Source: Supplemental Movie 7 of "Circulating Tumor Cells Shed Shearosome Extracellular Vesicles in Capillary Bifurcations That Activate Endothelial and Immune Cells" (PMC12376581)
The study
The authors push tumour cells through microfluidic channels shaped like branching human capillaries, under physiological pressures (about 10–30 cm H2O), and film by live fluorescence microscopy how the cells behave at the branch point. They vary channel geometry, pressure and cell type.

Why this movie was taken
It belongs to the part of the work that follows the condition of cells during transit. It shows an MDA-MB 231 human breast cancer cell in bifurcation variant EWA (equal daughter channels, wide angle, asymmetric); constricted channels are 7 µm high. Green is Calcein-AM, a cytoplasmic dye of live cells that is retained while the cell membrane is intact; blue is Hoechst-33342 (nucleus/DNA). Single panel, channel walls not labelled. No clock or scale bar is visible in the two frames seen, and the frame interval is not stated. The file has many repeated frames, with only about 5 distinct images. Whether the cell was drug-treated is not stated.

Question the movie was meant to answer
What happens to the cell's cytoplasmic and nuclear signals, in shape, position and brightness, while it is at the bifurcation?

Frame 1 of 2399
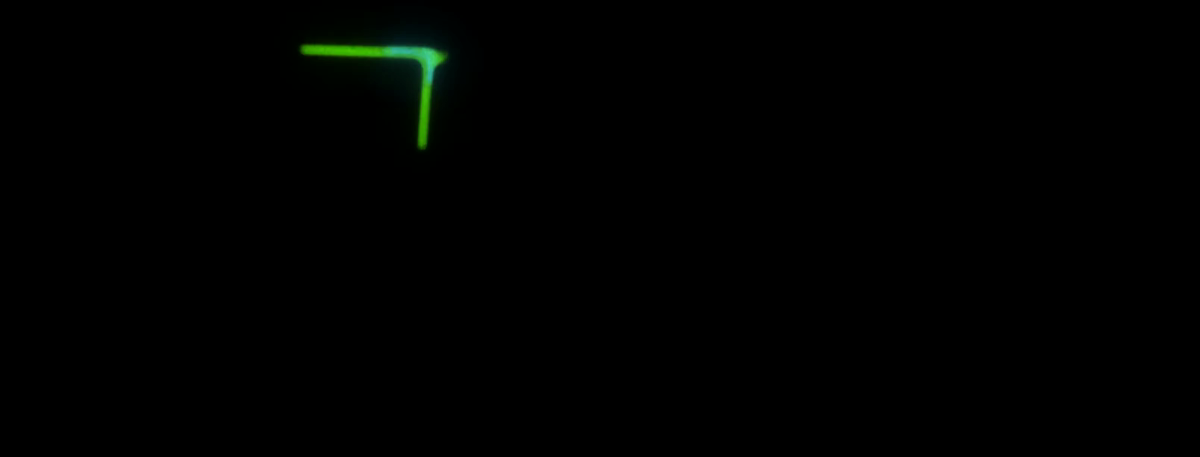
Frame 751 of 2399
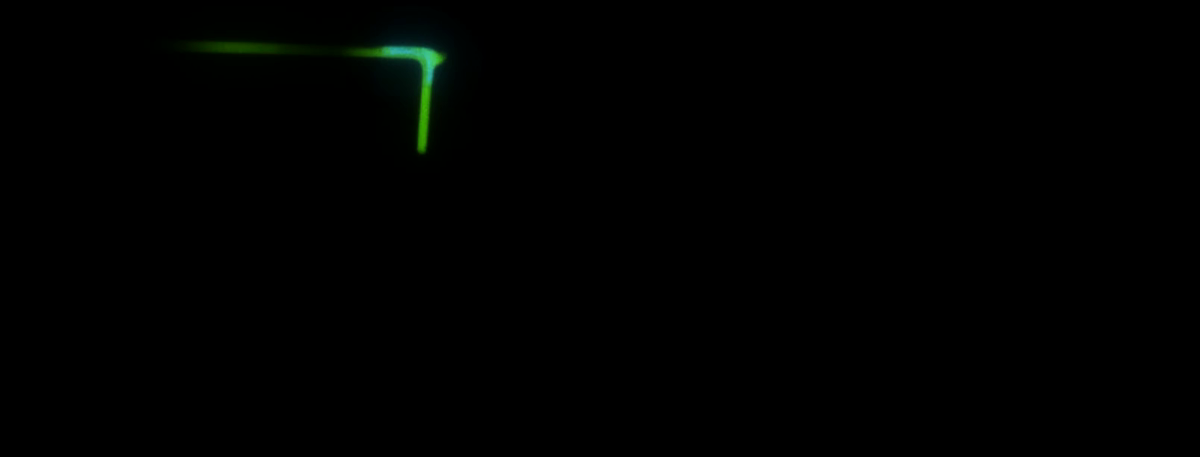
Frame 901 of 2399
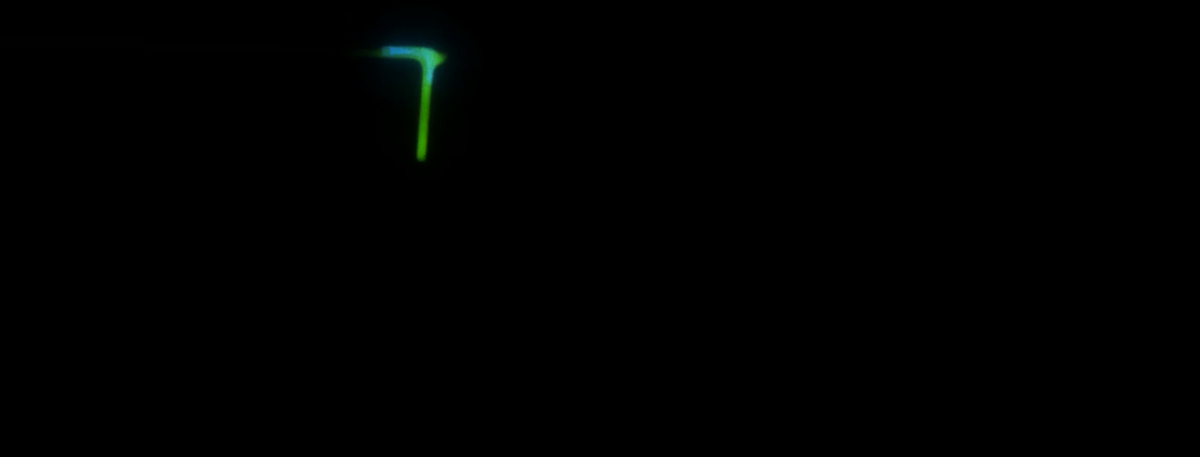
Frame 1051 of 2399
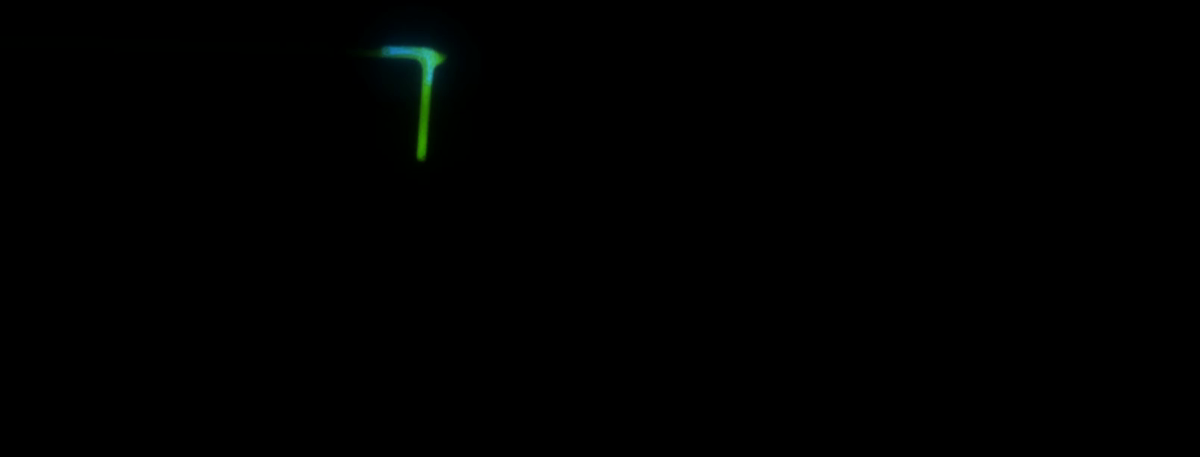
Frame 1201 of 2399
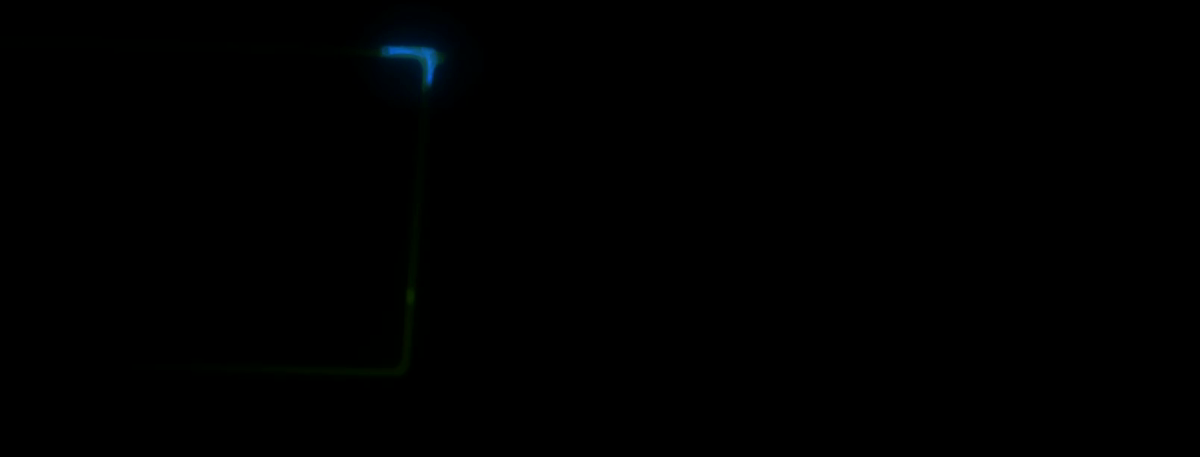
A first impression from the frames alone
One cell fails in two separate steps: the longer arm opens first, and the shorter arm stays filled until a later image. Seen: at frame 751 the long arm has lost its rounded tip and a calcein slug lies downstream, while the short arm is bright and closed. At 901 and 1051 the short arm is still filled, and by 1201 it has emptied. Established: cytoplasm is continuous, so one large tear would be expected to empty a whole cell of calcein unless something restricts exchange. Inference: the nucleus folded over the fork acts as a partial plug that briefly makes two compartments, so one side of a torn cell outlives the other. This would be a state in which calcein scored over the whole cell calls a ruptured cell alive.

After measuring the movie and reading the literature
Torn tumour cell empties arm by arm
In the one dying cell filmed, stretched over a capillary-like fork, one arm lost its dye about two recorded images before the other, but dye was already falling beyond the nucleus in between, so the delay alone does not show that the nucleus split the cell into two compartments.

What cannot be decided comes first. Whether the nucleus plugs the cell needs photobleaching, a membrane label, altered nuclei or at least a clock; none can be had from this movie. There is one lysing cell (1 of 1), and none of five other movies opened shows another. Figure S13D, which shows such an event, would not display.

A breast cancer cell hangs over a narrow fork, one arm in each daughter and its nucleus bent over the junction. The first reader saw the longer arm lose its dye first and proposed that the nucleus makes two compartments.

The order is real. The file has 16 distinct images, each repeated about 150 times. In image 6 the long arm is a fading slug downstream; in image 7 it is near background while the short arm is bright; from frame 1053 the short arm is gone too. Frames 901 and 1049 are one image, so the mixed state is a single time point.

The short arm is not untouched in that image. Dye rises from about 0.35 of its earlier level at the open end to 0.85 at the fork, dips to 0.75 in the near short arm beyond the nucleus, and is 1.0 near the tip. Between earlier images the same near-arm ratio stays within 0.97-1.04. There is no abrupt step at the nucleus. This is seen; that dye passed the nucleus is inferred, because thinning in height before a fragment forms could cause the dip.

The model went partly against me. Neither free nor hindered diffusion fits (rms 0.16 for both): a setting that matches the nuclear part leaves the short arm too full, and one that matches the short arm leaves the nuclear part too empty. A bright short arm needs no plug if little time has passed, but would need one if much has. The plug is neither shown nor excluded.

The authors call this shedding then lysis. In Movie S2 (one cell, another dye and channel) the stump after shedding is sharp, 5-6 px; here the torn end blurs from 5-6 to 13-16 px. That favours an open or poorly sealed end, but a brief seal remains possible.

One further fact: the short tip crept about 1 px or less per image, then jumped 7.4 px in the step after the long arm opened, and was gone in the next image. That the first failure loads the second arm is an inference from one jump.

The source scores lysis per cell and, in the passages read, does not describe arm order. This is a closer look at a reported event, of modest interest.

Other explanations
1. Nucleus as partial plug, about 25%. For: the larger loss lies along the nucleus; the short arm keeps 88% while the long arm is at background. Against: no step at the nucleus, and the near short arm is down to 0.75 while the tip is intact. A 5- to 10-fold hindered model fits no better (rms 0.162 against 0.163). Not excluded.

2. Shedding with resealing, then independent lysis (the caption), about 20%. For: caption and S13D legend; predicts this order. Against: blunt stump and loss along the nucleus, unlike the S2 stump. The S2 comparison is one cell with a different dye (CMFDA, better retained than calcein) and variant (UNA). A brief or partial seal is not excluded.

3. Thinning before a second fragment forms, as cause of the near-arm dip (can coexist with 1 or 2). For: the dip lies beyond the nucleus, not on it; the tip advances; a bead appears next. Against: width unchanged, but height cannot be seen. If true, the evidence that dye passed the nucleus is weakened.

4. Display, focus or bleaching artefact, under 5%. Short-tip brightness stays at 154-157 through image 7, the nucleus stays in place, nothing is saturated. Display gamma is unknown, so fractions are relative.

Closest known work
Nearest opened: PMC12376581 (source; passages read): same cell, shedding then lysis, scored per whole cell. Left as new, for one cell: the per-arm order, graded loss along the nucleus, blunt stump, and tip jump between the failures.

PMC11042361 (preprint; passages opened): same lysis statement and scoring.

PMC13197843 (passages opened): clusters at bifurcations; Cyto-D raises lysis; nothing in those passages on emptying order within a cell.

PMC11208511 (search abstract only): nuclear envelope rupture under capillary constriction; a different membrane.

PMC6680784 (search abstract only): mechanical lysis at point constrictions.

Nuclear-piston work (nucleus separating pressure compartments in a migrating cell) is recalled, not retrieved by checks: a lead only.

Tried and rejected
First regions missed the long arm (wrong rows); values not used, replaced in a check. The diffusion model was not used to estimate hindrance: it misfits, and hindrance trades off with time. Whole-arm dye in S2 as a no-loss control is weakened because that cell moves into the lower arm; the stump edge is used instead. Hoechst brightening (119 to 159) was not used as a permeability clock. Bead speed was not turned into time. S13D could not be opened.

